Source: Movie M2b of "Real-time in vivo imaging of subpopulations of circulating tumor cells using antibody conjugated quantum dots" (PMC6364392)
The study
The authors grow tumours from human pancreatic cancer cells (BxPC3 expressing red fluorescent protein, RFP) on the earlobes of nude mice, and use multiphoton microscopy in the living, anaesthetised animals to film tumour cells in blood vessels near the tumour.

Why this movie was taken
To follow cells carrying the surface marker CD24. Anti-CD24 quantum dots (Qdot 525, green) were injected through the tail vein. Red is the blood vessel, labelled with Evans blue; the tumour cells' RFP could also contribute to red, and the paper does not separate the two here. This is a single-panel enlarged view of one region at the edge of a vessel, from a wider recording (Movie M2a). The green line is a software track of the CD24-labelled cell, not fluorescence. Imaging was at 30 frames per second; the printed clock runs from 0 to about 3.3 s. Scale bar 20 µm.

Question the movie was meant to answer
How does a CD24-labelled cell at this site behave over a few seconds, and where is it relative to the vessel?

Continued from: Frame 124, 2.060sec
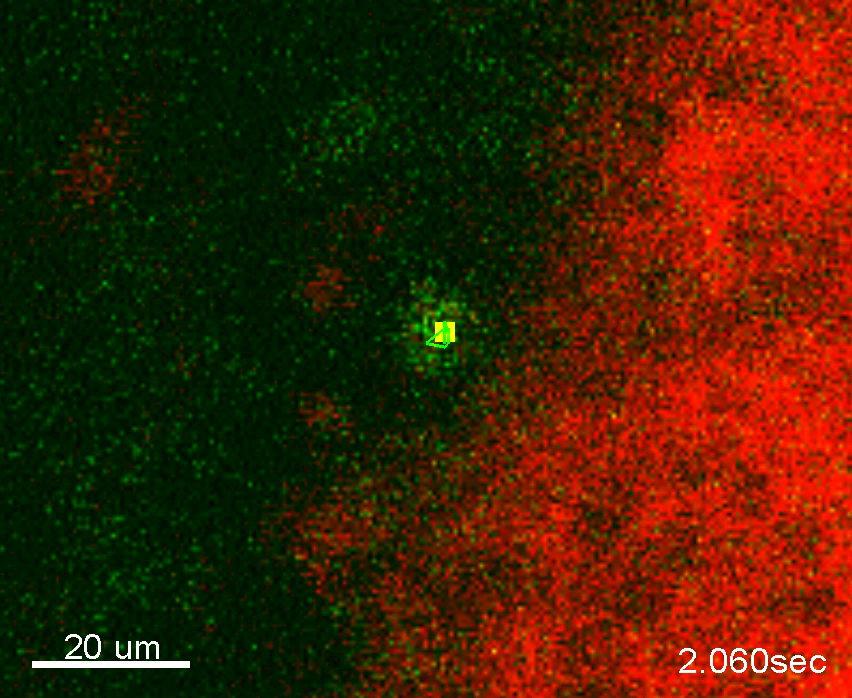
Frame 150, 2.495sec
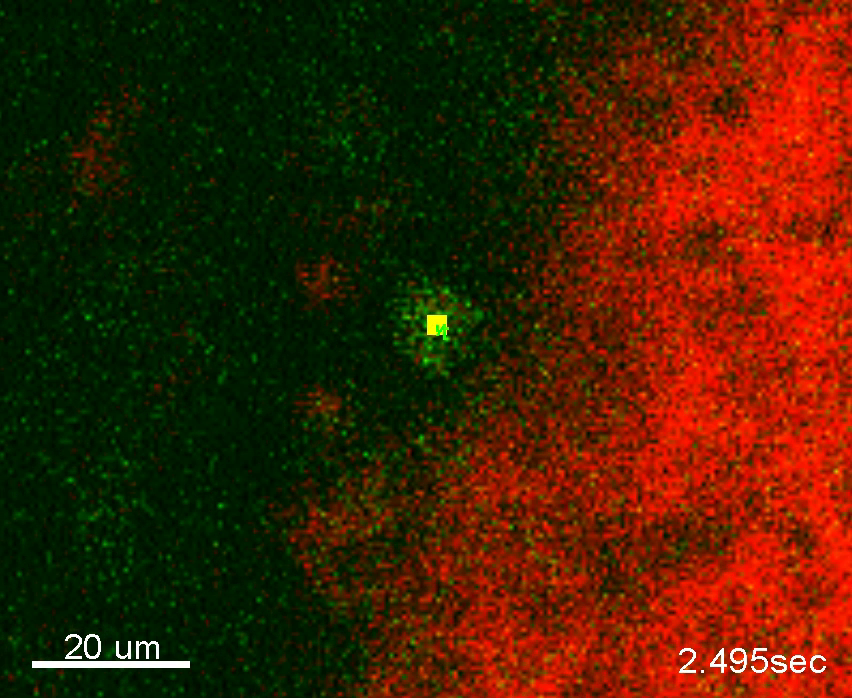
Two unlabelled dark cells interact with the vessel wall, one still rolling and one coming to a stop, while the CD24-labelled cell stays retained beside them. The first travels another 10 µm or so along the vessel in 0.44 s, about 23 µm per second. The second slides in near the plasma margin, slows at about 2.16 s and stays, roughly 9 µm from a patch that has held its place throughout. This looks like rolling followed by arrest, the usual route by which leukocytes leave the bloodstream, though here the cells' identity is a guess. It supports reading the fixed dark patches as cells already adhering to the endothelium.

Faster objects pass too. A quantum-dot spot about 3 µm across appears in the plasma at 2.127 s and has left its site 0.03 s later, when another lies about 35 µm away; I cannot prove they are the same. In the wider recording of this vessel, one labelled speck runs along it at about 0.9–1.0 mm per second at this time. Such specks are probably quantum-dot clusters or labelled fragments, too small for a whole cell like the tracked one.

The tracked cell shifts only about 1 µm, matched by its nearest patches, so it neither flows nor rolls. The dim gap persists.

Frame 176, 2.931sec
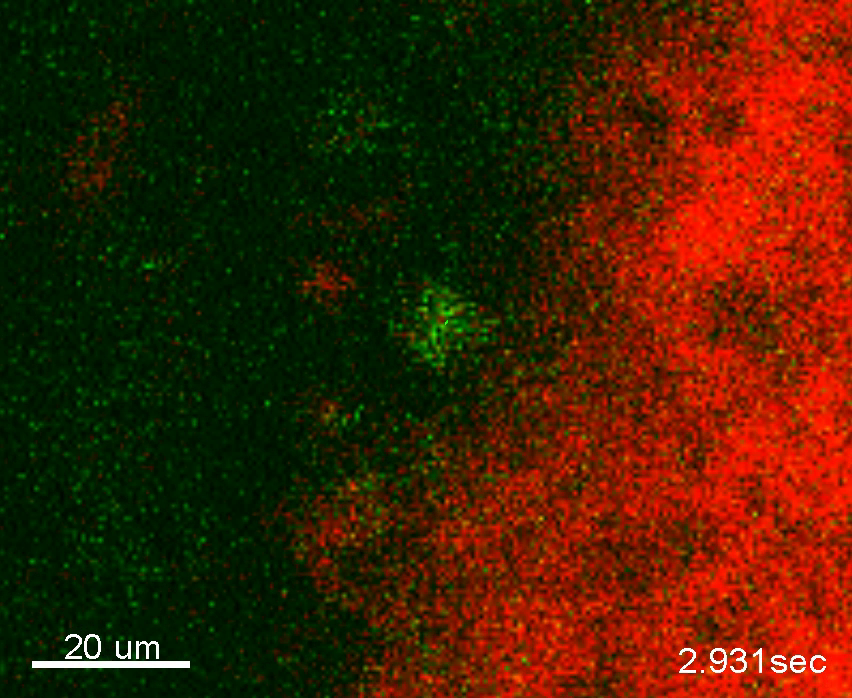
The CD24-labelled cell remains retained beside the vessel, more like a tissue-resident or firmly stuck cell than a rolling one. Its glow ends about 1 µm from where it was 0.44 s earlier, and the nearest patch shifts by no more, so it shows no clear movement of its own. Its brightness fluctuates from image to image within detection noise and slight focus changes, with no lasting loss of quantum-dot signal. The dim gap and the cell's weak Evans blue/RFP signal both persist.

The dark cell that stopped near the plasma margin is still there, so its arrest lasts at least 0.7 s and does not look like a momentary pause. In other work, leukocytes counted as adherent stay put for 30 s or more [PMC7700516], longer than this movie can show. The other dark cell keeps rolling along the wall early in this interval, then can no longer be followed after about 2.7 s. It may have left the optical plane or gone back into the stream. The remaining dark patches hold their sites, although their contrast flickers.

The tracking marker disappears several times while the cell is plainly visible, so its presence or absence says nothing about the cell itself.

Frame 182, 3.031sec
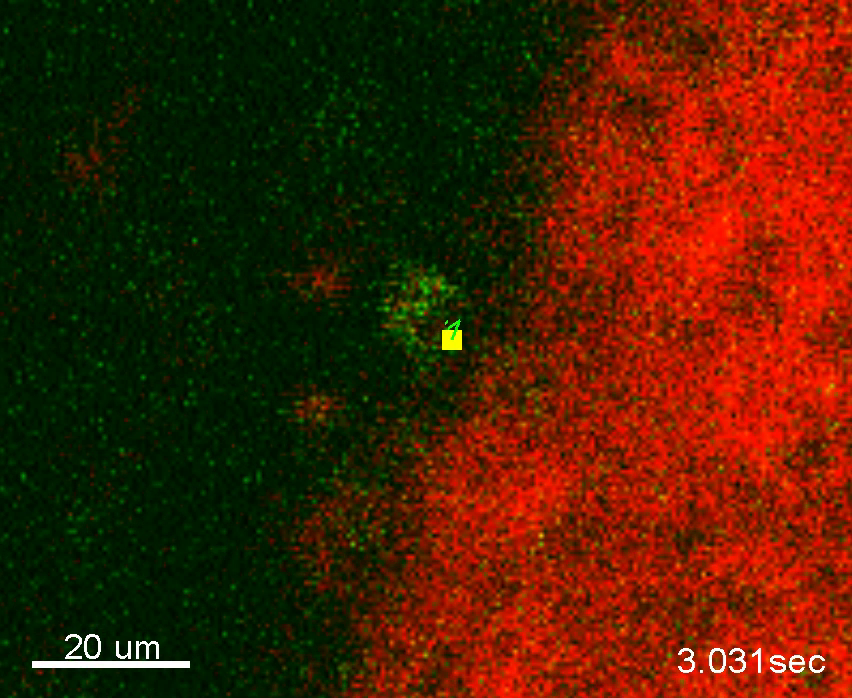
The ear tissue is probably starting a second lurch, tilting or shifting the CD24-labelled cell through the optical plane. For most of the interval the cell stays in place; then, in about 0.03 s, its glow moves roughly 3 µm and becomes dimmer. The fainter quantum-dot patch fades too, while the plasma margin sharpens and part of it advances several micrometres. The first lurch began in much the same way, about 1.6 s earlier. That spacing would suit slow breathing under anaesthesia, though two events cannot establish a rhythm.

The two nearest patches move only about 1–1.5 µm, so this time the cell does not simply match its neighbours. Deforming tissue, or a different slice through the cell, could explain the excess; crawling is far too slow. The cell moves away from the vessel, so nothing suggests release into the blood.

The dim gap persists even beside the sharper margin, modestly favouring a position outside the lumen. The tracking marker sits about 6 µm from the cell's centre and moves differently, so it misreports the motion.

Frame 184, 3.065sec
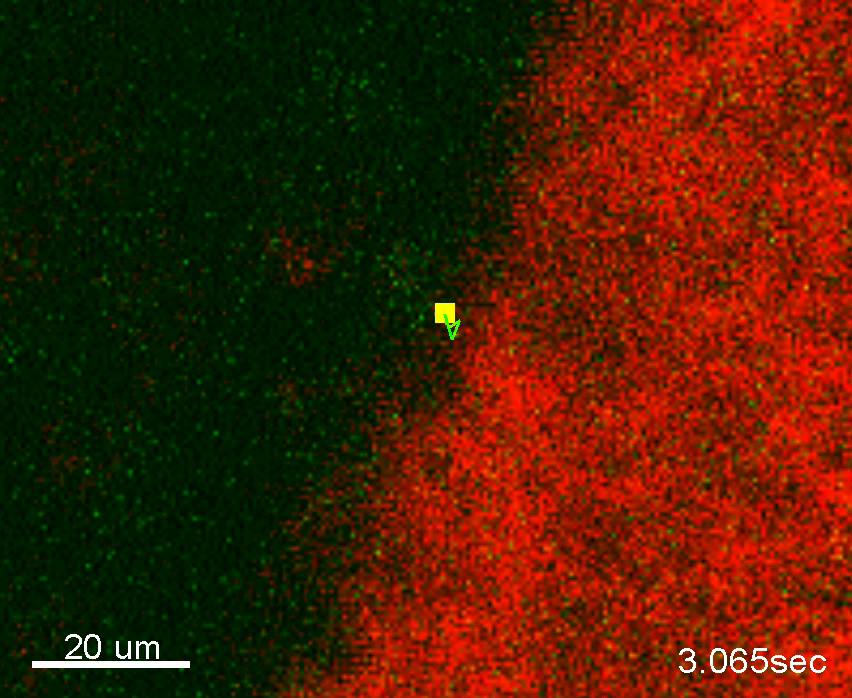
The second lurch is now under way: the ear tissue carries the CD24-labelled cell almost out of the optical plane, rather than the cell letting go. Within about 0.03 s its quantum-dot signal falls to a faint haze, roughly 3–4 µm farther from the vessel and along it, while the two nearest patches fade and shift about 3–4 µm the same way. This time neighbours and cell move together within error, so the excess motion in my last note was probably local tissue deformation or a different slice through the cell.

The plasma margin sharpens and lies about 4–7 µm farther out. The tissue's sideways shift could account for much of that, so dilation is not needed. The margin reaches almost the same place as at the matching stage of the first lurch, close against the cell's last clear site. This again shows a wall that slopes in depth, and does not settle which side of it the cell occupies.

The Evans blue pattern changes throughout the lumen, but flow and the new plane cannot be separated here. No labelled cell appears in the blood.

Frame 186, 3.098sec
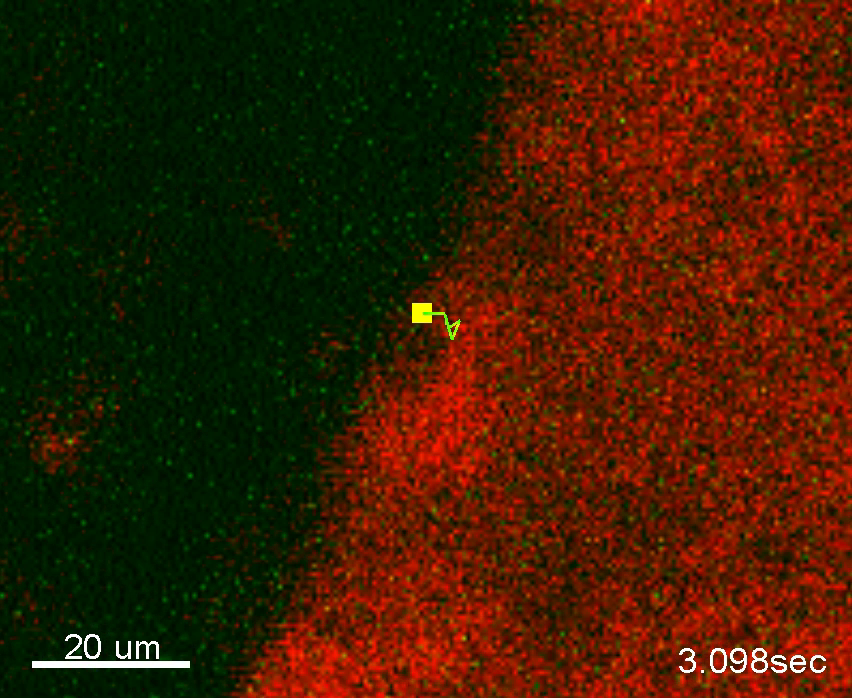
The second lurch repeats the first closely, so a recurring body movement, perhaps slow breathing, probably sweeps the tissue through the optical plane and hides the CD24-labelled cell. In one roughly 0.03 s step, its haze sinks into background and the fainter quantum-dot patch is lost too. The nearest patch beyond the vessel fades and shifts about 5 µm, while a patch farther out brightens. Similar changes occurred about 1.64 s earlier, which strengthens the idea of a rhythm, though two cycles remain few.

The plasma margin sharpens and advances about 5–6 µm beside the cell's site but less elsewhere, much of it explicable by tissue displacement. Evans blue weakens through much of the lumen but stays strong near part of the wall, and the round dark patches seen between the lurches are no longer distinct. This again suggests a section through open lumen, away from the wall they belong to, rather than dilation.

Dyed plasma now reaches roughly the cell's last clear site. Allowing for tissue shift, the hidden cell could still lie outside. No labelled cell appears in the blood, and the marker's 3 µm step follows no visible cell.

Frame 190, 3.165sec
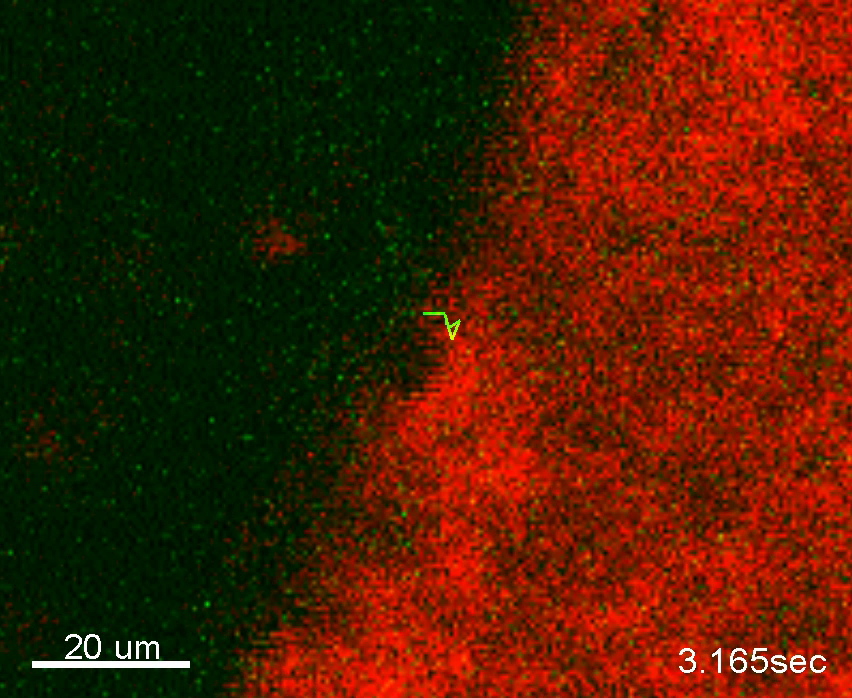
The ear tissue is probably swinging back from its second lurch, starting to bring the CD24-labelled cell's side of the vessel back toward the optical plane. Until about 3.15 s the tissue stays near its farthest shift, with the plasma margin far out and the Evans blue signal weak. Within one further step, the margin beside the track withdraws by roughly 3–6 µm and becomes uneven, though it hardly moves farther along the vessel. The patch nearer the vessel brightens as the outer one fades, and no constriction would swap them.

The first lurch also turned back about 0.07 s after the cell vanished, roughly 1.67 s earlier. Matching returns strengthen the case for slow breathing, still from only two cycles.

The cell has not clearly returned. A faint quantum-dot haze just outside the margin could be its out-of-focus glow, but barely exceeds noise. A dim notch reopens beside the track, so the cell's position outside the lumen remains plausible but unproven. The plasma brightens in a new pattern, which refocusing and moving blood cells could both produce.

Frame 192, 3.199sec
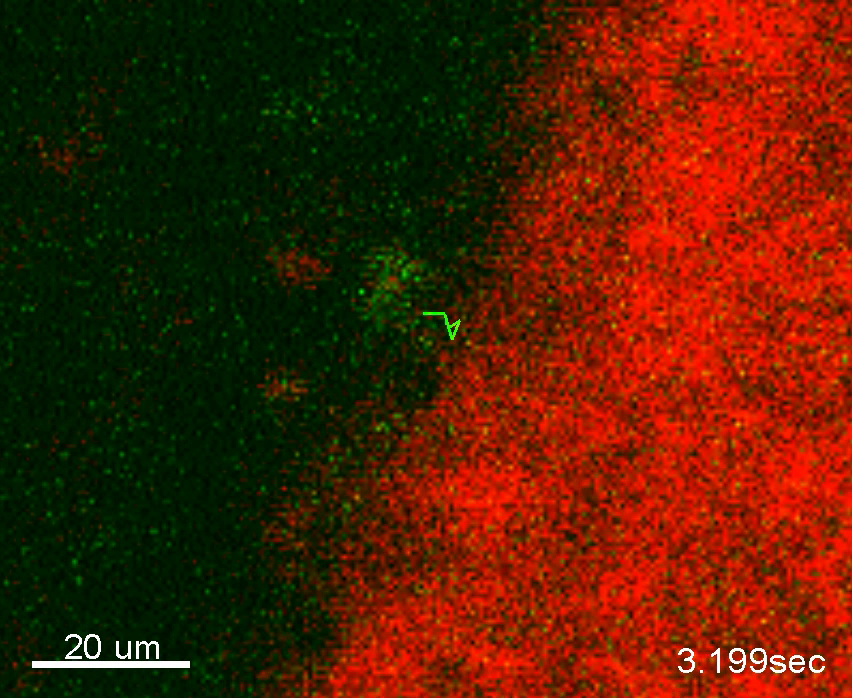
The returning ear tissue brings the CD24-labelled cell back beside the vessel, so for a second time it was hidden rather than released into the blood. Within one roughly 0.03 s step, a grainy quantum-dot patch about 8–10 µm across emerges near the earlier faint haze, which was therefore probably the out-of-focus cell. The cell and its nearest visible neighbour both shift about 3–4 µm in broadly similar directions, so no motion of its own stands out. The fainter quantum-dot patch also reappears, about 25 µm away, again moving with the tissue.

Both lurches hide the cell for about 0.1 s, and the two returns lie about 1.67 s apart. That equals some 36 movements per minute. It is slow for breathing: anaesthetised mice in other studies took about 70 to 180 breaths per minute [PMC8493718, PMC8222234]. Deep anaesthesia or another periodic body movement could explain it, and two cycles remain few.

The plasma margin withdraws by several micrometres, too fast for constriction, and reopens the dim gap. A place in the tissue outside the vessel looks likelier, but firm adhesion to a sloping wall remains possible. Plasma signal strengthens across the lumen, mainly suggesting refocusing.

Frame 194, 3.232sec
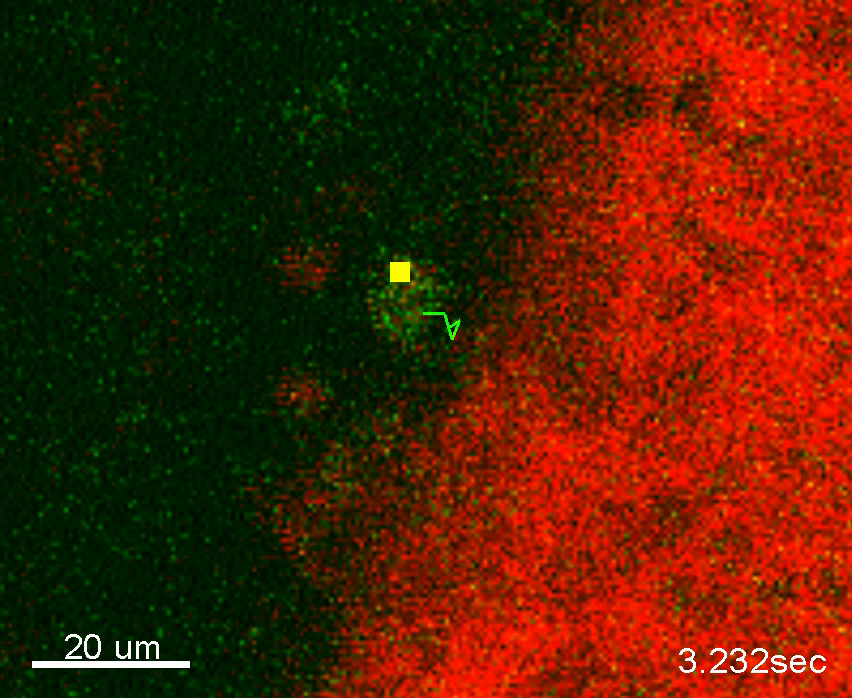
The CD24-labelled cell again emerges intact after the second lurch, so it probably sits in the tissue or is firmly attached to the vessel wall. In one step of about 0.03 s, its quantum-dot signal fills out into a rounded shape roughly 10–11 µm across, close to its original size. It shifts about 3 µm toward the vessel and along it, while the two nearest patches move about 1–2.5 µm. Returning tissue probably accounts for much of this; the excess may reflect uneven tissue deformation or a more complete slice through the cell.

The same stage of the first return came about 1.67 s earlier, again supporting a recurring body movement. The plasma margin beside and beyond the cell withdraws by about 2–4 µm, keeping a dim gap.

Weak Evans blue/RFP signal again overlaps the cell across that gap, modestly favouring RFP. Two round dark patches near the plasma margin are distinct again as the plane returns to the wall, so the fixed cell and the recently arrested one have probably both held on through the lurch. The returned marker sits near the cell's edge, so it does not measure the motion precisely.

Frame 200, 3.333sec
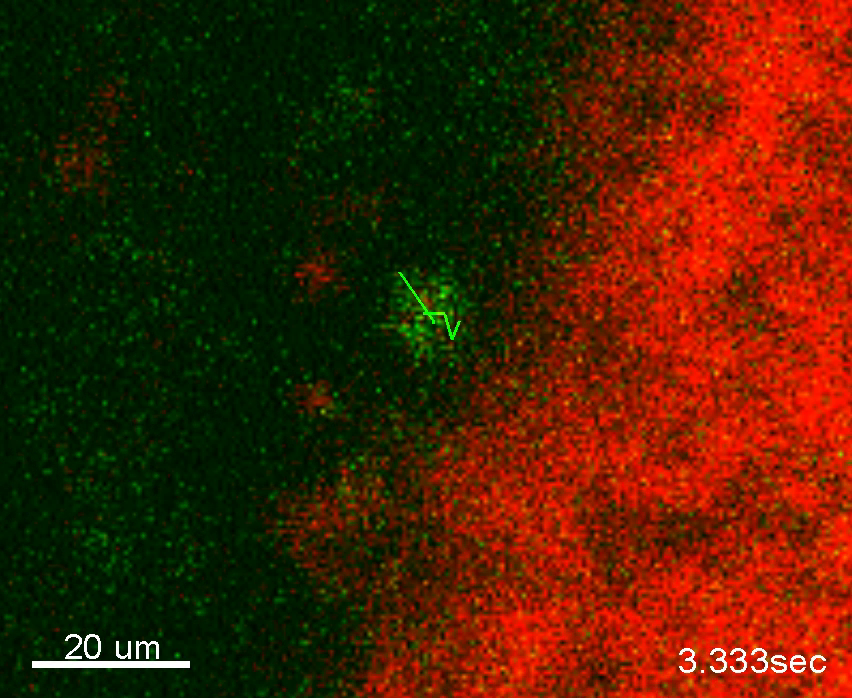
The CD24-labelled cell settles with the ear tissue after the second lurch and stays beside the vessel, so its attachment or tissue position has survived two swings. It shifts about 3 µm over 0.1 s while the two nearest patches move about 1.5–2 µm in broadly the same direction; the rest is within localisation error and uneven tissue deformation. Its quantum-dot signal brightens and becomes more compact as it nears focus. The track's 7–8 µm step overstates the movement.

The plasma margin withdraws a few micrometres farther, keeping the dim gap. The pair of dark patches present since the start is back at its site, allowing for tissue shift, and the cell that arrested at about 2.16 s is still detectable. Both have therefore outlasted the lurch, as firmly adherent cells would. The finer mottling of the plasma still changes between images, so blood probably keeps flowing past them.

Over 3.3 s the labelled cell therefore behaves as retained, probably just outside the lumen, though adhesion to a sloping wall remains possible. It does not roll as the unlabelled cell did on the same vessel. Crawling is untested, and the cell's tumour identity is unproven.

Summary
A vessel beside a pancreatic tumour carries blood past one retained cell bearing anti-CD24 quantum dots. At 0.000 s the cell is rounded, about 11 µm across, and separated from most of the Evans blue-labelled plasma by a dim gap. Round dark patches in the plasma, about 5–6 µm wide, keep their places while a finer mottling changes with every image; they are probably cells adhering to the sloping wall, with blood flowing beneath. At about 1.36–1.42 s the ear tissue lurches. By 1.423 s the cell has left the optical plane and another section of the vessel is in view; it returns between 1.524 and 1.624 s. From about 1.66 s an unlabelled dark cell rolls along the wall at about 26 µm per second for some 25 µm, and at about 2.16 s a second one stops beside an adherent neighbour and stays. A second lurch hides the labelled cell around 3.065–3.165 s, and it reappears from 3.199 s. By 3.333 s it lies about 4 µm from its starting point, but its nearest patches have shifted almost equally. It is therefore anchored relative to its surroundings to within about 2 µm, whether by tissue or by firm adhesion to the wall.

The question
The movie answers partly. Behaviour is fairly clear: the cell is retained for 3.3 s, without free flow or steady rolling, and survives both disappearances. The same vessel supplies the comparison. Rolling cells move about 13 µm in 0.4 s, and in the wider recording labelled specks run at about 1 mm per second, whereas the labelled cell only follows the tissue. Its spacing from the nearest patch varies by up to about 2–3 µm as the tissue shifts, without steady travel along the wall. The track's jumps largely reflect tissue motion and marker errors. Crawling at micrometres per minute could not be detected. The wider recording is titled as a cell moving across the vessel wall; no crossing is visible in these seconds.

Position is less certain. The cell lies beside the vessel, and the recurring dim gap favours a site just outside the lumen. Plasma covering its last site at 1.457 s shows that the wall slopes in depth, so adhesion inside remains possible. The cell carries a compact signal in the Evans blue/RFP channel, stronger than at the same distance from the vessel nearby; RFP, dye uptake or spill-over of quantum-dot light could each give it. Tumour identity is unproven.

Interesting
More than a dozen dark patches hold their sites over the wall, one dark cell rolls past at 1.66–2.7 s, and another arrests at 2.16 s. This looks like leukocytes rolling and adhering on activated tumour endothelium, where P-selectin could also hold CD24-bearing cells. Confidence that rolling and arrest occur is high, because the motion survives correction for tissue movement and is absent from the first 1.3 s; confidence that the cells are leukocytes is moderate, and some fixed patches could be endothelial nuclei. Ly6G or CD45 labelling and P-selectin blockade would test this.

Faint quantum-dot patches persist outside the vessel, one about 28 µm from the cell, and shift roughly with the tissue. They could mean antibody leaked from tumour vessels and bound CD24-bearing cells or was taken up by macrophages. Confidence that they are real structures is moderate, and that they are labelled is low. Isotype-control dots, depth stacks and macrophage staining would test this.

The two lurches come about 1.65 s apart, near 36 per minute, and in the wider recording the whole field moves with them. Breathing is the obvious candidate, but anaesthetised mice in other studies breathe at about 70–180 per minute [PMC8493718, PMC8222234], so deep anaesthesia or another body movement must be considered. Confidence in the cause is low to moderate from two cycles. A breathing record would test it, and gated imaging would reduce false migration tracks.

